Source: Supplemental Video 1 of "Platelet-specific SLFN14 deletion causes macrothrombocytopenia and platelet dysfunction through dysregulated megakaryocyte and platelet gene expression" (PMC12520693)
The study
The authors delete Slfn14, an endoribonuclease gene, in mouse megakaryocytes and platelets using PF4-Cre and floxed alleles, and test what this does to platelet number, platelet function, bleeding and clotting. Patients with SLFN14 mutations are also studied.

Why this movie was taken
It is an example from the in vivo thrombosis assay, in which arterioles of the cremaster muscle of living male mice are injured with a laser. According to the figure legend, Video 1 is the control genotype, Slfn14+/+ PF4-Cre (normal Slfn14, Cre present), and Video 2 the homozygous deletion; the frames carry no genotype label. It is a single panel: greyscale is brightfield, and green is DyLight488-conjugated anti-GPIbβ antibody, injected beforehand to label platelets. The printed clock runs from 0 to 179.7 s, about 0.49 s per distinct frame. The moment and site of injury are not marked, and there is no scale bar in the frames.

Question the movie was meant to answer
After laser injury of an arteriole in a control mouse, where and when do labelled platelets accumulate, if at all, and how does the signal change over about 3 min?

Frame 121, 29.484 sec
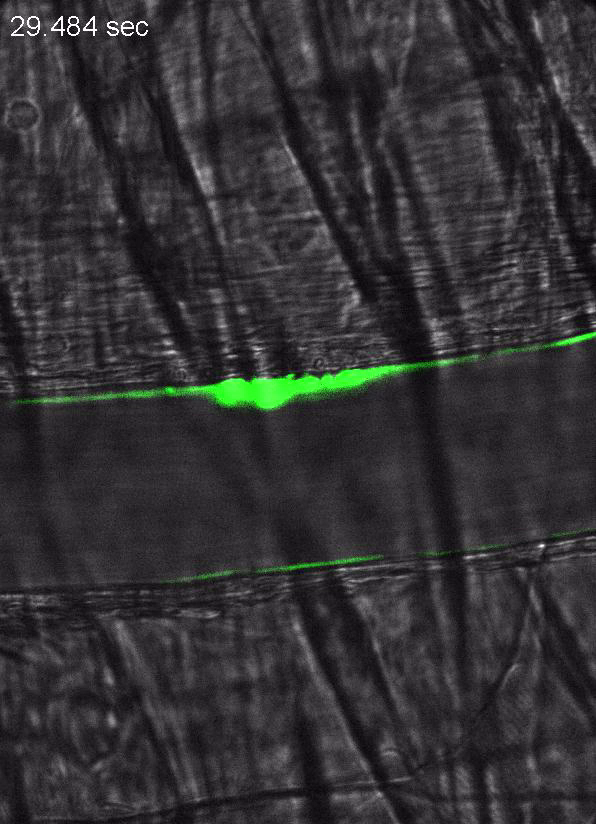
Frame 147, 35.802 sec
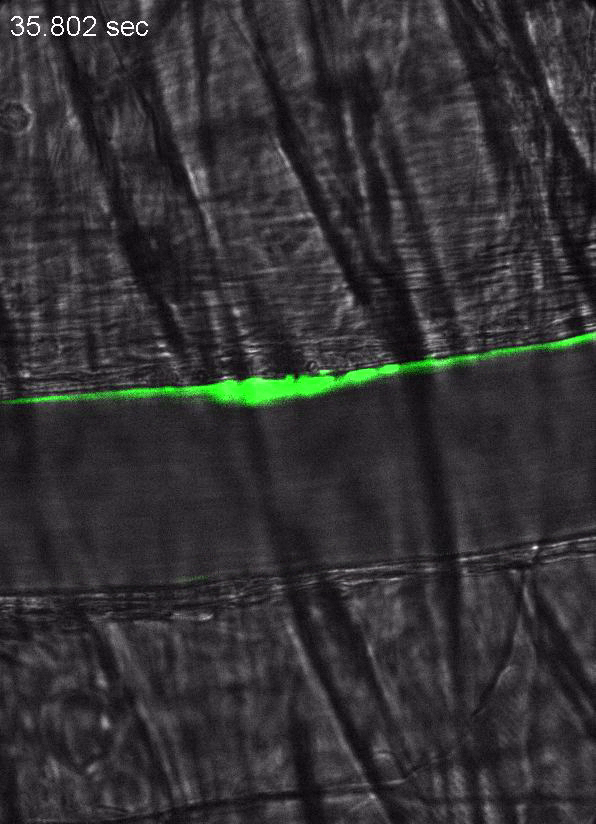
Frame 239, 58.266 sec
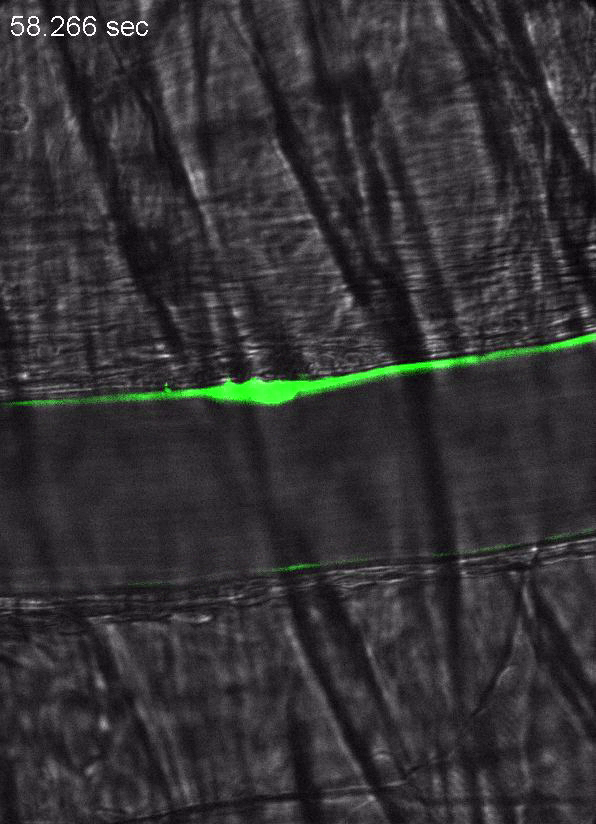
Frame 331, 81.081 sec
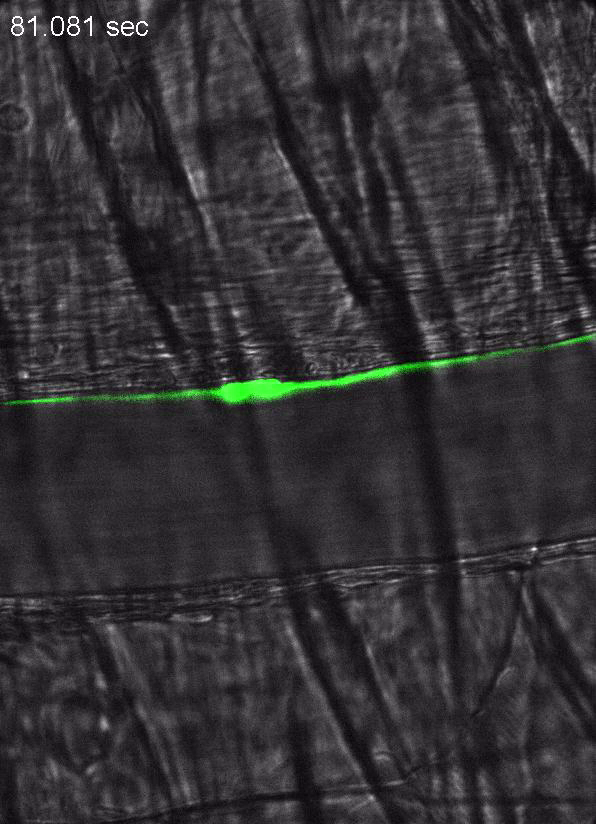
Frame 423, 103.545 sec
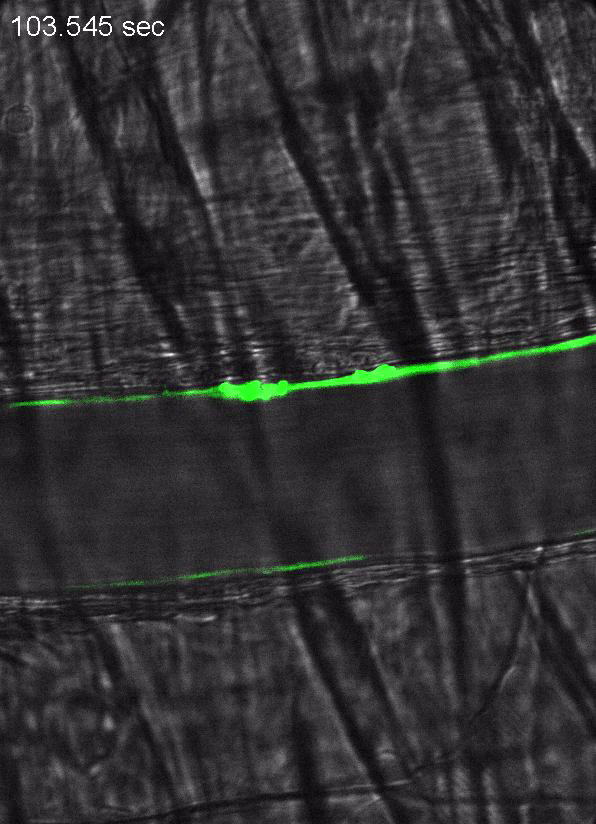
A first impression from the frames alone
A row of unlabelled rounded outlines becomes clear in the wall where the thrombus rear was lost. Seen: in brightfield, one small ring is visible here around 20-30 s. A scalloped row is clear by about 87-103 s and stays to the end. No matching row is obvious at 0 s. The notes describe only labelled platelets and do not explain it. Inference: endothelial or smooth muscle cells may be swelling or blebbing after laser damage, red cells may have leaked into the wall, or leukocytes or vacuoles may lie there. The serrated wall-side platelet edge at about 29-36 s overlaps this stretch, so those knobs could be platelets lodged between bulging wall cells. Slow focus drift or wall repositioning after the lumen step could instead have revealed a pre-existing structure.

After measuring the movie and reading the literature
Rounded bodies grow in injured artery wall
In one laser-injured mouse arteriole, thin flat layers of the vessel wall beside the clot opened over tens of seconds into unlabelled rounded bodies and the wall thickened there, but what the bodies are and why they form was not tested, and the injured wall of the only other movie did not clearly do the same.

The tests that would say what these bodies are (cell labels, a permeability or death dye, z-stacks, an uninjured vessel) cannot be run on these movies, and the one other movie does not repeat the finding in its injured wall. What follows is a description of one vessel.

Just after injury the wall beside the thrombus is a set of thin parallel lines. At 11.8-13.8 s a ring appears, while the thrombus is still large. From about 14 s a second body opens beside it, and by 70-80 s there is a scalloped row that stays to the end. The bodies lie on the tissue side of the platelet line and carry no platelet label.

They grow in place. In the time trace through one body, two wall lines move apart over about 45 s, from about 19 to 29 px. Tracking shows thickening in 12 of 12 windows along the injured stretch, 0 of 7 in the same wall outside it and 0 of 19 in muscle. That argues against focus drift. On the opposite wall 4 of 19 windows thickened. Timing is later with distance upstream but irregular elsewhere, so a spreading wave is not shown.

Video 2, from a mutant mouse, is mixed. Its injured wall thickened in 1 of 19 windows, with no clear row. Its opposite wall gained rounded outlines by about 17-25 s and thickened in 14 of 19 windows, including far from the injury. One vessel per genotype says nothing about Slfn14.

The best reading, at about 55%, is that flat wall cells round up or swell after damage. The growth is seen; cells, cell type and mechanism are inferred. The main rival is recovery of walls stretched by an abrupt outward jump at 2.8 s. The jump is field-wide and the Video 1 thickening is local, which speaks against it, but the broad change in Video 2's opposite wall speaks for it. The jump also prevents a fair comparison with frames before injury.

The paper does not mention the wall; Figure 5F-G and the supplemental data show platelets or nothing on this assay. The nearest opened paper, PMC10231993, shows phosphatidylserine exposed along the vessel wall in the same assay, beyond the injury and sometimes on the opposite wall, usually plateauing by 180 s. A wall response is therefore known. What is left as new is its visible change of shape, which the passages read do not report.

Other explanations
A) Re-thickening of walls stretched at the 2.8 s jump (tone, recoil, local constriction): about 25%, may overlap the main reading. For: layers look compressed after the jump; Video 2's opposite wall thickens widely. Against: in Video 1 the jump is field-wide but thickening is 12 of 12 windows against 0 of 7; the opposite wall's inner edge mostly drifts outward (up to about 3 px), so no clear constriction.
b) Plasma leak or oedema separating wall layers: about 10%. For: lines part. Against: discrete ringed bodies. Untestable without a dye.
c) Leukocytes or red cells in the wall: about 4%. Bodies expand in place and no arrival is seen, but neither cell is labelled.
d) Unlabelled or ballooning platelets: about 3%. Outlines lie on the tissue side of the green contour.
e) Focus drift revealing an old structure: about 3%. Drift would not widen one stretch of wall with muscle at 0.83-0.97 correlation. A local wall tilt cannot be excluded without z-stacks; Video 2 has lens-like lines in its opposite wall at 0 s.
Loss of the thrombus rear unmasking the row is not supported for the first ring, which forms under a still large thrombus.

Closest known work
Nearest: PMC10231993 (opened; TMEM16E, laser injury of cremaster arterioles). Phosphatidylserine appears on the vessel wall, not in the platelet mass, usually plateaus by 180 s, consistently extends proximal and distal to the ablation and reaches the opposite wall in about 20-33% of injuries. Same: wall response, extent, time scale. Differs: annexin signal; no change of wall shape in the passages read. Left as new: label-free rounding and thickening of the wall, in one vessel. No annexin was used here, so a link is inference.
PMC12338662 (opened): endothelial rounding and blebbing under histones or ionomycin in culture; not laser injury.
PMC6899896 (opened): laser thrombosis with vessel-wall BAMBI and labelled neutrophils; no wall swelling in passages read.
PMC10771506 (opened): laser perforation and clot-flow modelling; no wall shape change in passages read.
Leads not opened: PMC6012506, PMC5459805 (platelet ballooning).
Only passages around search words were read, in open-access papers.

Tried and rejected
Pre-injury against late correlation as proof: rejected, the 2.8 s jump lowers it in uninjured wall too. A wave spreading from the injury: withdrawn, half-times are ordered on the upstream side only. Correlation half-times as a front: rejected, brightness steps at about 55 and 100 s contaminate them. Opposite wall as unchanged control: rejected, its texture changes and it thickens in 4 of 19 windows. Video 2 as a localised repeat: withdrawn, thickening in 14 of 19 windows including the right edge. First flow control run gave no output, rerun as; the Video 2 muscle was not measured by flow, and its correlation fell to 0.61-0.71 at x=335-375.

